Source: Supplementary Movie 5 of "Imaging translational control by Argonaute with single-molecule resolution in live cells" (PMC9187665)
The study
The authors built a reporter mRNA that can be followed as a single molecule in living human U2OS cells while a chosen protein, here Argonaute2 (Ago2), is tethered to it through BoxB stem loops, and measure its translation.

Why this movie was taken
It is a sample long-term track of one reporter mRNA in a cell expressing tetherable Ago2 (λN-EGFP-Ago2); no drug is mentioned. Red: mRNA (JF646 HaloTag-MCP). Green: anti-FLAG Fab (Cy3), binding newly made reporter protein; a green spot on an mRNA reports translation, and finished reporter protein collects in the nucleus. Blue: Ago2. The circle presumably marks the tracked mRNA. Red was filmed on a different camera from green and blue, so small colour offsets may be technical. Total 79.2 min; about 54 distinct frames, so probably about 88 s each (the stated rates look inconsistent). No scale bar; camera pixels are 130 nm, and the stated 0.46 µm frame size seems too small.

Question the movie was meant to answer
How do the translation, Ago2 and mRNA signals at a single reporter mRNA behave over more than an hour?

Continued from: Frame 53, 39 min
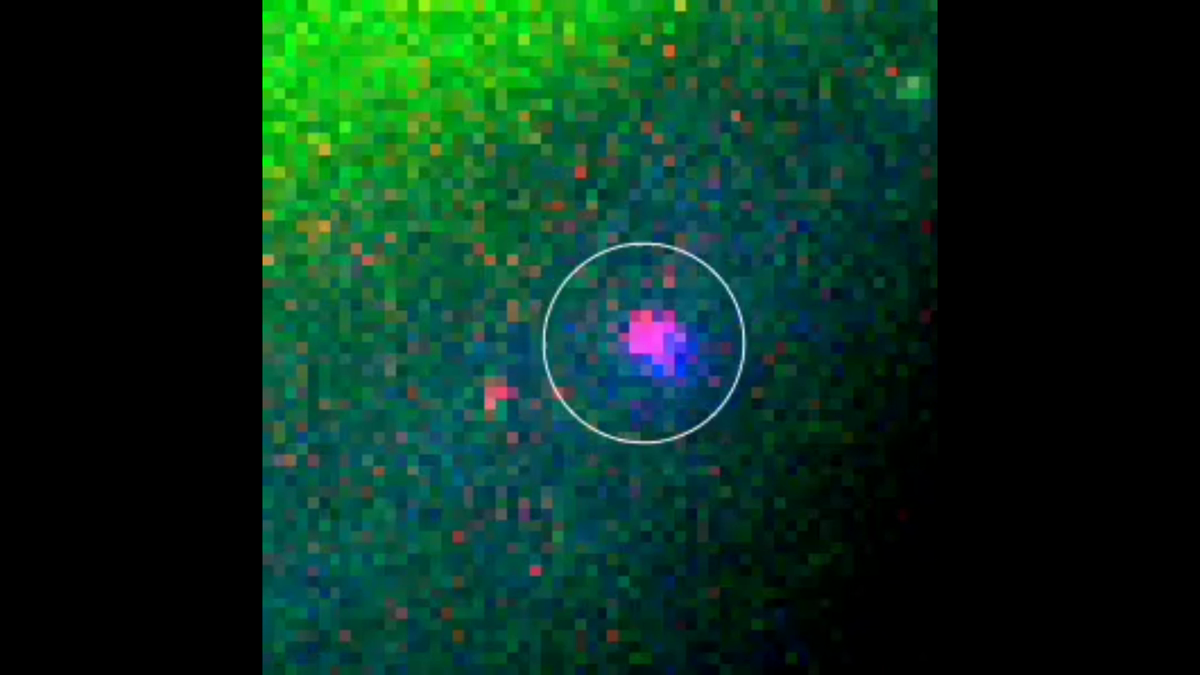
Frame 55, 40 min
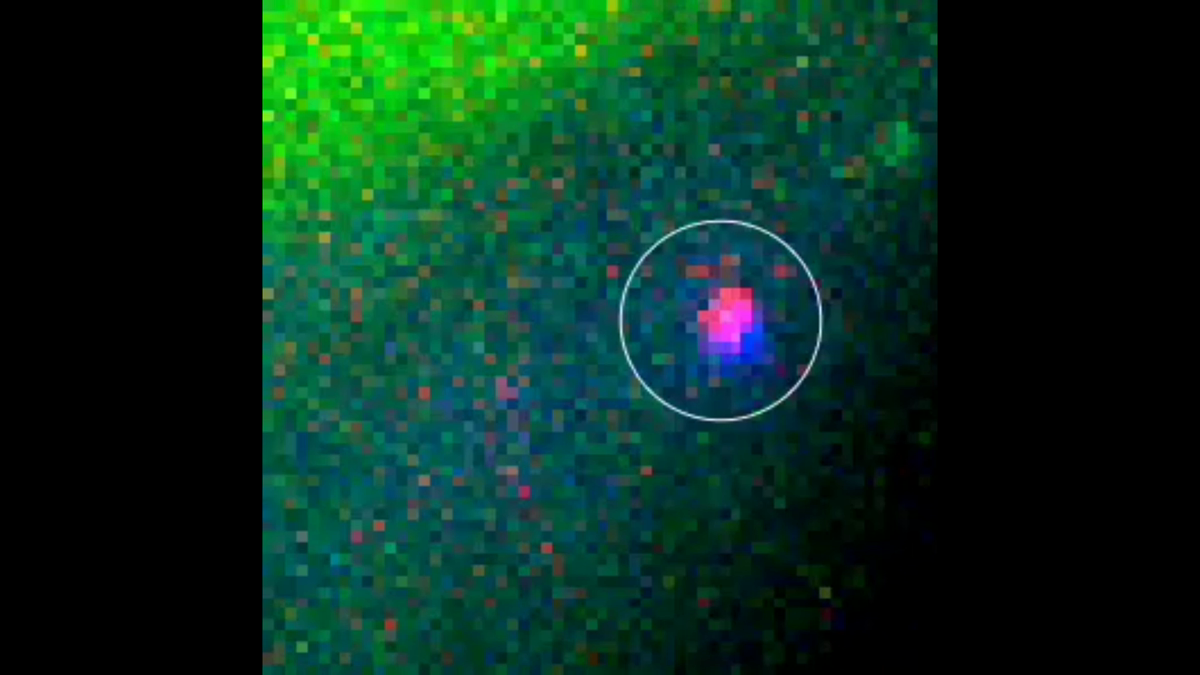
The silenced mRNA makes another larger excursion with its Ago2, about 0.9 µm in one sampling step, mostly along the nuclear border. The nuclear and cell boundaries shift far less. After the short step before it, this fits the same uneven wandering, though a brief motor-driven run is possible. Ago2 stays about 0.25 µm away on the edge-facing side and remains strong, so the complex stays together with no sign of mRNA loss. One or two paler pixels in the MCP signal do not form a distinct Fab spot, so translation remains undetectable.

The small Fab spot farther along the cytoplasm persists, somewhat more diffuse and about 0.7 µm from its last position. Its reappearance confirms a real object, but without a clear MCP signal beside it now, it could be free reporter protein rather than a translating mRNA. The second MCP spot has faded to a weak trace near its old place, so it may have left focus.

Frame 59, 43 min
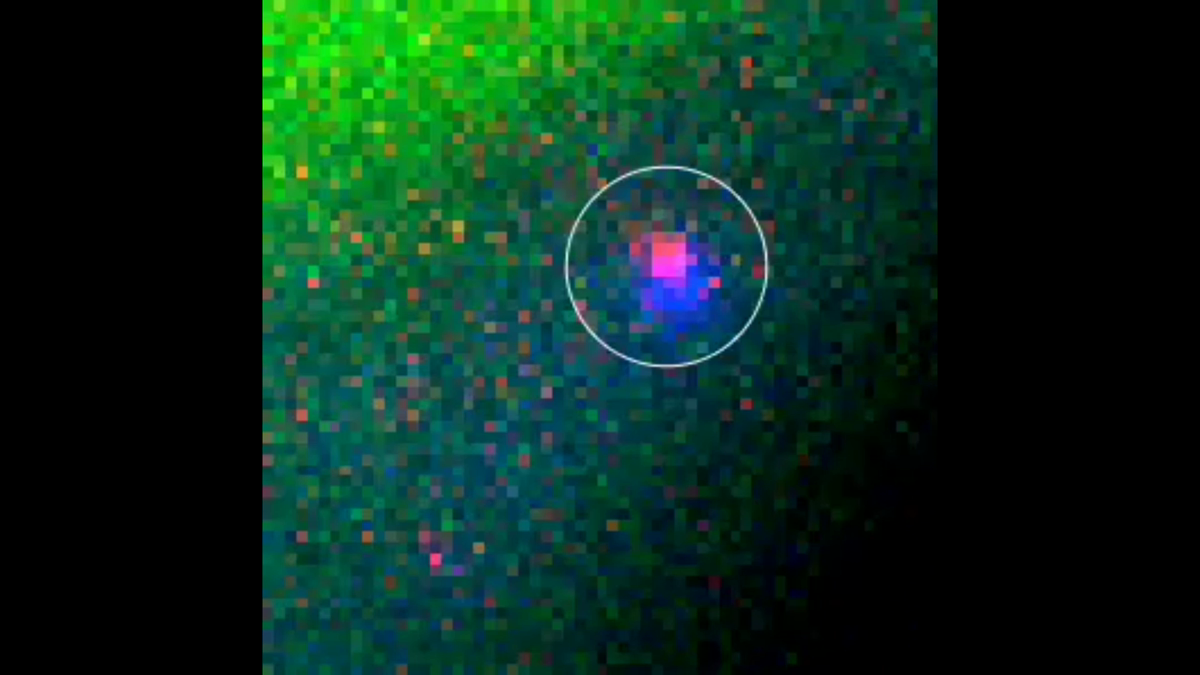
The silenced mRNA reverses direction, and its Ago2 goes with it. The particle moves about 0.5 µm, mostly outward, by 42 min, then roughly 1.5 µm back toward the nucleus in the next sampling step, one of its larger moves. The nuclear and cell boundaries shift less, so this again looks like uneven wandering; a short motor-driven run could also produce the longer step.

After that step, Ago2 is broader and reaches slightly farther from a more compact MCP signal, with an offset of about 0.33 µm. The particle may have turned, changed focus or moved between exposures, so one frame does not show Ago2 recruitment or loosening of the tether. MCP stays bright, with no sign of decay, and no distinct Fab spot appears.

The Fab spot farther along the cytoplasm is gone by 42 min. Having never been followed with a clear mRNA, it remains weak evidence for translation nearby. At 42 min another MCP spot without Ago2 or Fab appears about 4 µm away on the other side, showing again that an mRNA here can be silent without visible Ago2.

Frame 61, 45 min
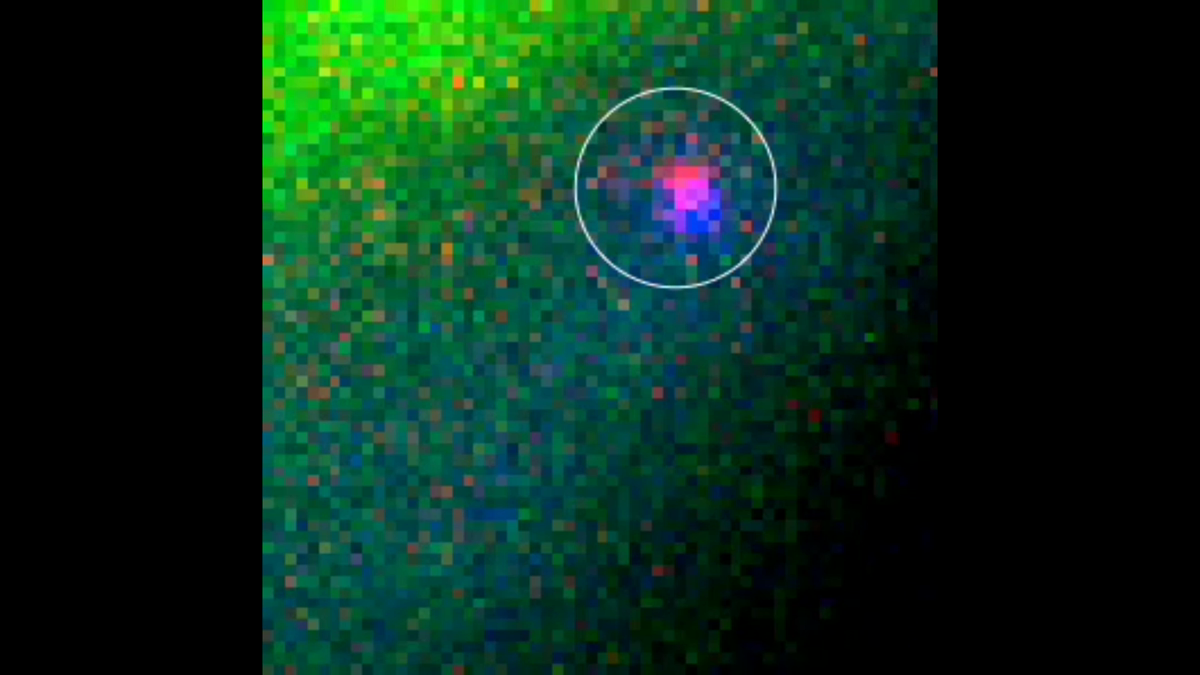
The silenced mRNA keeps wandering with its Ago2, stepping about 0.9 µm in one sampling interval, obliquely: along the nuclear border and toward the nucleus in about equal measure. The nuclear and cell boundaries shift less, so most of this is movement through the cytoplasm, within the range of its earlier uneven steps.

Ago2 is more compact again and overlaps the MCP more, with its edge-facing offset back to just under 0.3 µm. The broader, farther-reaching Ago2 at 43 min was therefore transient, so it gives no support for a loosened tether; focus or particle orientation could explain it. MCP remains strong, with no sign of decay, and no distinct Fab spot appears, so translation is still undetectable.

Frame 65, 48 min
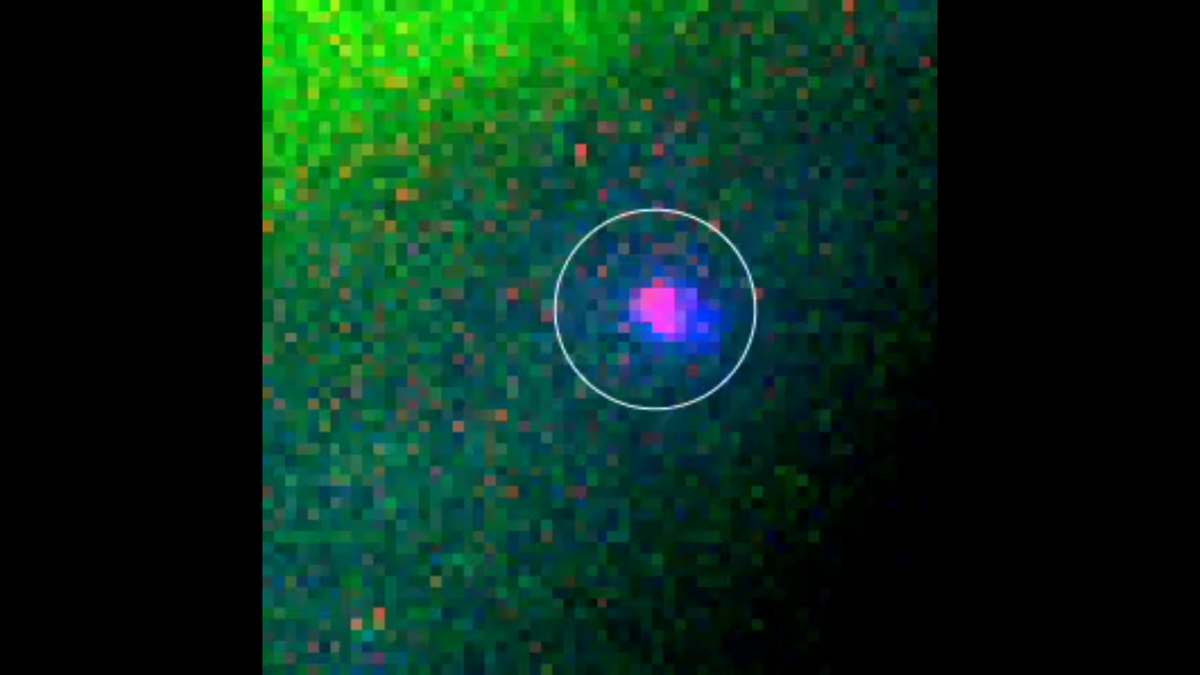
The silenced mRNA turns back toward the cell edge with its Ago2. It moves about 0.5 µm, mostly outward, by 46 min, then about 1 µm, along the nuclear border and outward, by 48 min. The nuclear boundary moves much less, so this looks like the same uneven wandering, with a brief motor-driven run still possible.

At 48 min Ago2 is broader than at any earlier time, and the direction of its displacement from the MCP has swung by about 35 degrees, while the distance falls to about 0.2 µm. A fixed camera offset would keep its direction, so it cannot explain all of this. The complex may have rotated or rearranged, or moved between exposures. Ago2 has been larger than in the first 25 min since about 27 min, so some of the broadening may reflect more Ago2 at the particle, but focus varies too much to tell from one frame.

MCP remains strong and no distinct Fab spot joins it, so the mRNA persists without detectable translation.

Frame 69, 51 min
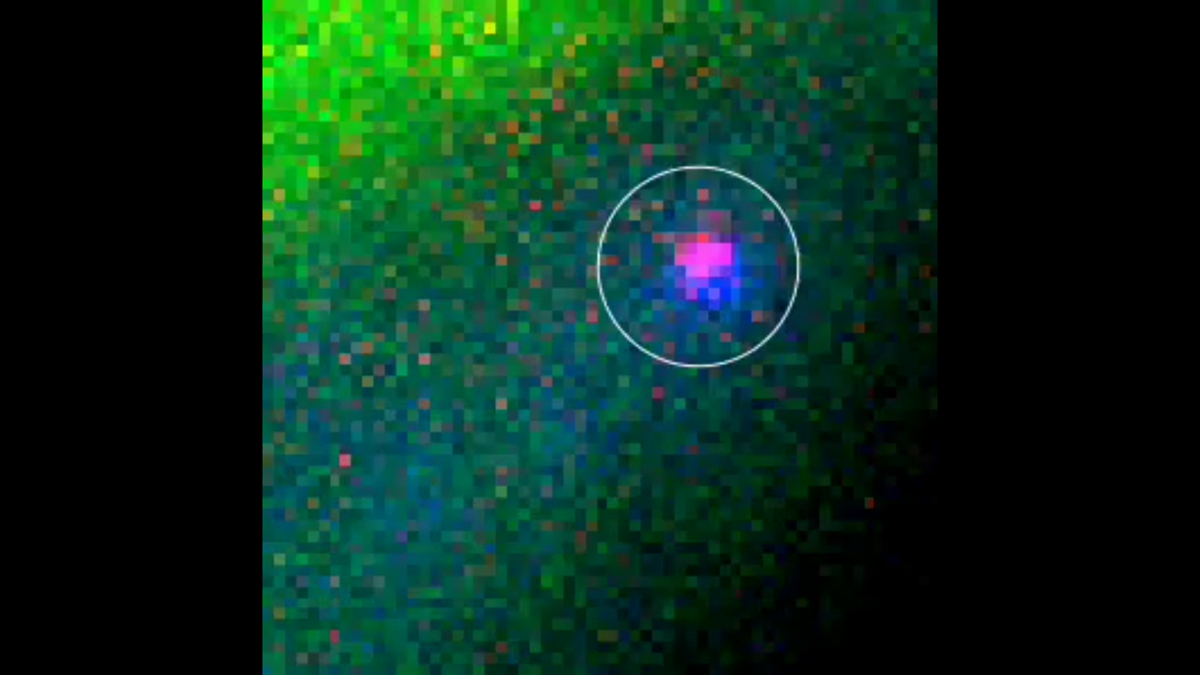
The silenced mRNA keeps wandering and takes Ago2 with it. It steps about 0.7 µm, mostly along the nuclear border, by about 49 min, then about 0.5 µm back toward the nucleus by 51 min. The net shift is roughly 0.8 µm, mostly along the border. The turn again favours diffusion over sustained transport.

Ago2 has swung back from its position at 48 min to its usual side of the MCP, just under 0.3 µm away. That swing was therefore transient, and the particle turning or moving between exposures could explain it, with no lasting rearrangement of the complex needed. Ago2 stays broad and strong through 51 min.

The Ago2 signal is slightly paler around 49 min, where same-camera Fab would be expected, but it forms no distinct spot and is gone by 51 min. Translation is still undetectable, and the strong MCP signal gives no sign of decay.

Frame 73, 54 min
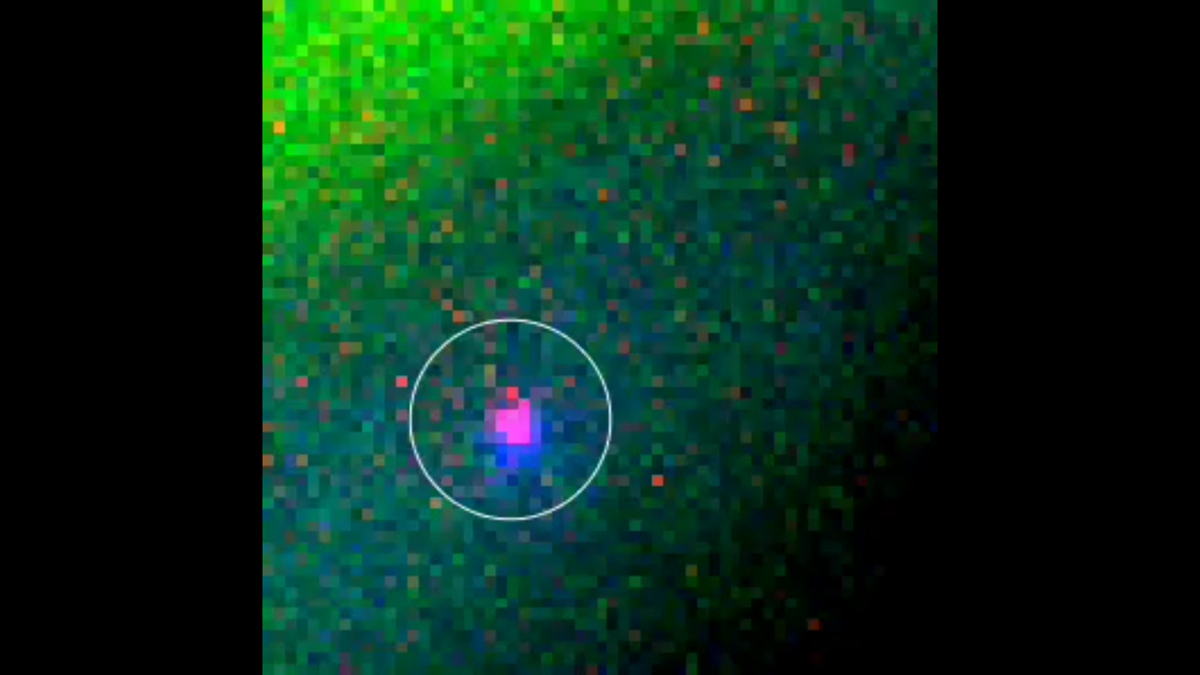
The mRNA makes its largest jump of the track so far and still carries its Ago2. It first moves about 0.5 µm, mostly along the nuclear border, then roughly 2.5 µm further that way in one sampling step, while the nuclear and cell boundaries shift much less. At its usual rate of diffusion a step this long would be rare, so a brief release from tethering or a motor-driven run of a few seconds is likely. The particle is therefore not held in one fixed zone. The path was not sampled, but this is the only bright MCP–Ago2 pair in view before and after, so it is probably the same particle.

Ago2 stays within about 0.25 µm of the MCP, again supporting binding. In the same step MCP becomes smaller and loses roughly a third of its signal, while Ago2 changes less. One frame cannot separate defocus from loss of MCP, of an associated mRNA or of part of the mRNA. No distinct Fab spot appears, and translation remains undetectable.

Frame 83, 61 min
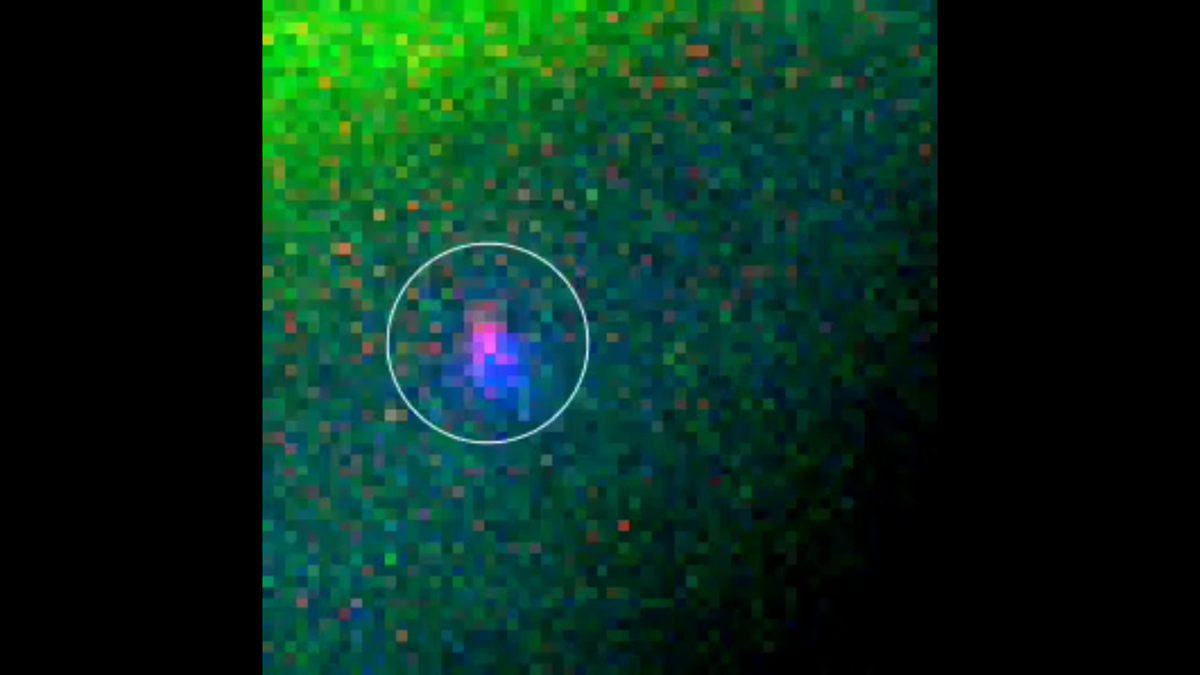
The mRNA wanders on in short steps of about 0.3 to 1 µm after its long jump, still carrying its Ago2. It moves to and fro along the nuclear border until 58 min, then toward the nucleus in the last two steps, ending about 1 µm from its 54 min position. The reversals again fit slow, uneven diffusion, with the 54 min jump a brief release or run.

MCP has not returned to its level before the jump: through this interval it stays about a third lower, and it is lowest at 61 min. Persistence across several frames makes a passing focus change less likely. It may reflect bleached or lost MCP, separation from a second mRNA, or partial decay, and the movie cannot choose between them. Ago2 remains distinct and broad at 60 to 61 min, so binding persists.

Paler pixels on the MCP's nuclear-facing side at 58 and 61 min lie away from Ago2 and form no distinct Fab spot, so translation remains undetectable. A compact Fab spot appears more than 5 µm away along the cytoplasm at 60 min without clear MCP, then is gone; it may be free reporter protein.

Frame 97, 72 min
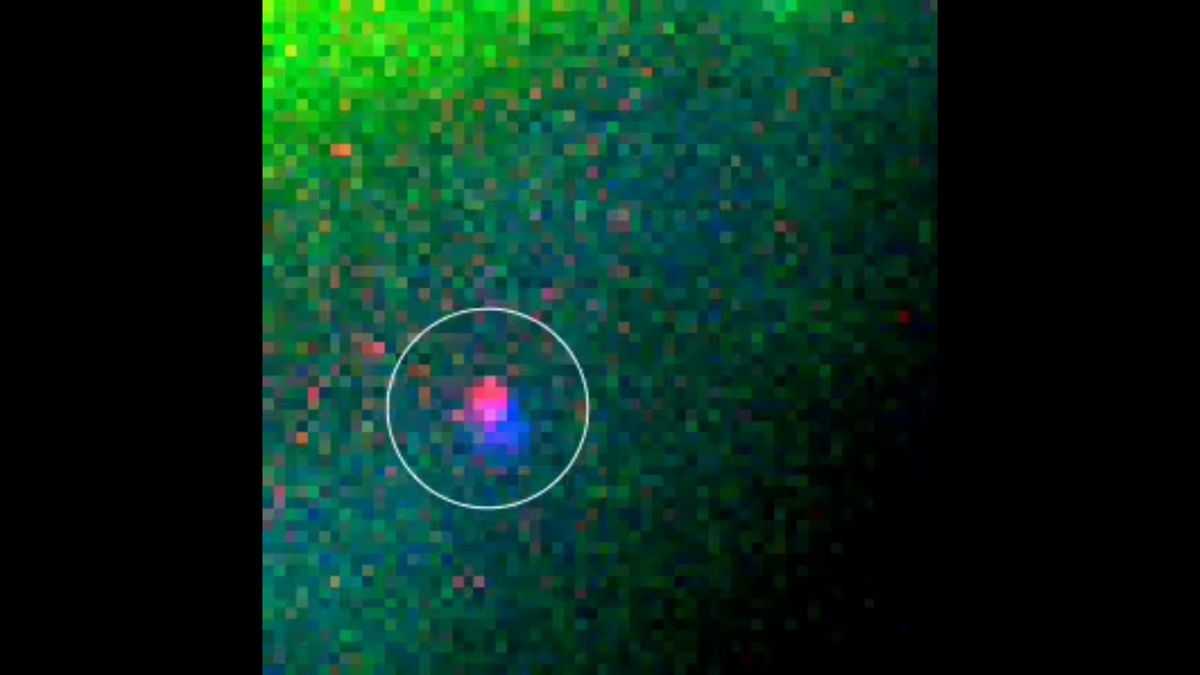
The mRNA persists with its Ago2, wandering without detectable translation, but with less MCP than in its first 50 min. MCP recovers from its low point at 61 min by 63 min, then stays about a third below the level before the 54 min jump. The fall is therefore lasting. Because it came within a few frames and then levelled off, steady bleaching alone does not explain it well. Loss of part of the MCP, separation from a second mRNA, or partial trimming of the stem-loop region are all possible.

The particle steps about 0.3 µm toward the nucleus, then about 0.5 µm back. It barely moves from 64 to 67 min (about 0.1 µm per step), moves 0.3 µm and then 0.7 µm toward the cell edge by 70 min, and returns slightly, for a net shift of about 0.7 µm. Crowding or transient anchoring could cause the pause, though random steps could too.

Ago2 stays bound, about 0.2 to 0.3 µm from the MCP. Its focus shrinks from about 66 min, back to its size of the first 25 min, so some λN-Ago2 may have left or bleached.

No Fab spot joins the particle. Sustained Ago2 occupancy still coincides with a silent but persisting mRNA.

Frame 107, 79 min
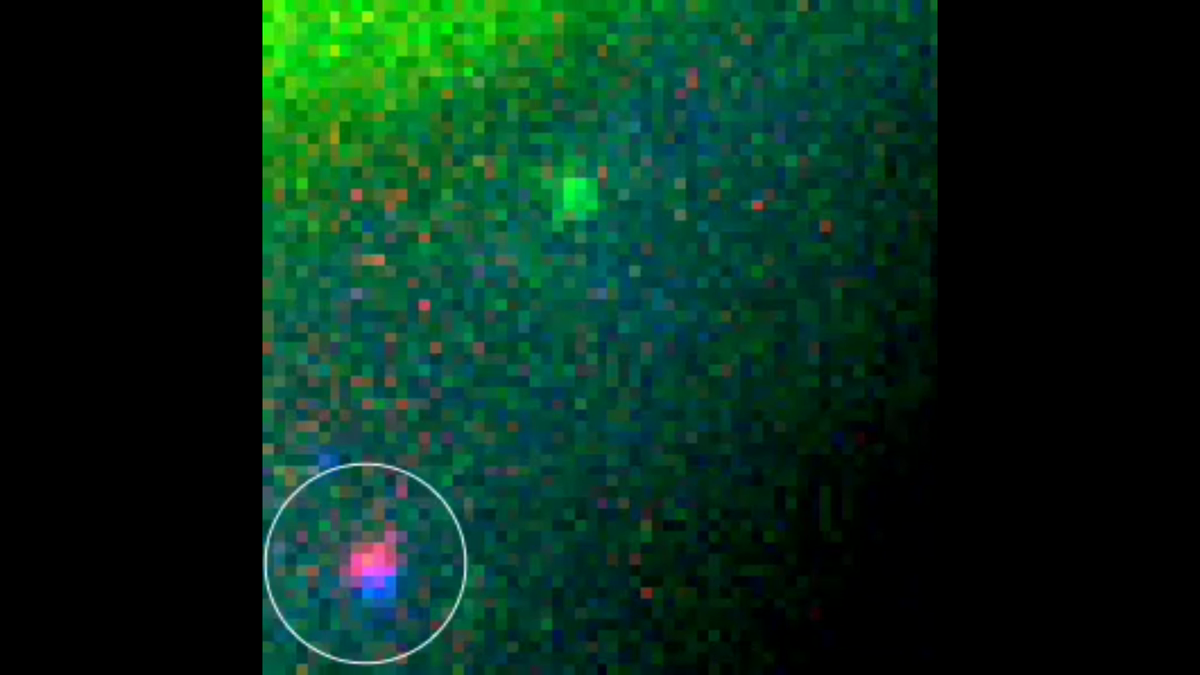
The mRNA reaches the end of the track still holding Ago2 and still without detectable translation. It takes uneven steps of about 0.3 to 0.6 µm until 78 min, then moves roughly 1.3 µm in the last one, for a net shift of about 2.3 µm, mostly along the nuclear border. Ago2 follows throughout, staying about 0.25 µm away and as compact as in the first 25 min. MCP remains clear and steady at its reduced level, so the mRNA persists without further loss.

A compact, bright Fab spot appears more than 5 µm away, about midway between nucleus and cell edge, at 75 min. It persists, probably as one moving object, through 79 min, including a jump of about 2 µm, and ends closer to the nucleus. Without clear MCP or Ago2, it may be clustered reporter protein or a polysome whose mRNA is poorly labelled. Still, it shows that Fab foci are detectable late in this cell, so probe exhaustion is unlikely to explain the tracked mRNA's silence. Prolonged Ago2 occupancy thus coincides with repression without complete mRNA loss, though one molecule cannot prove cause.

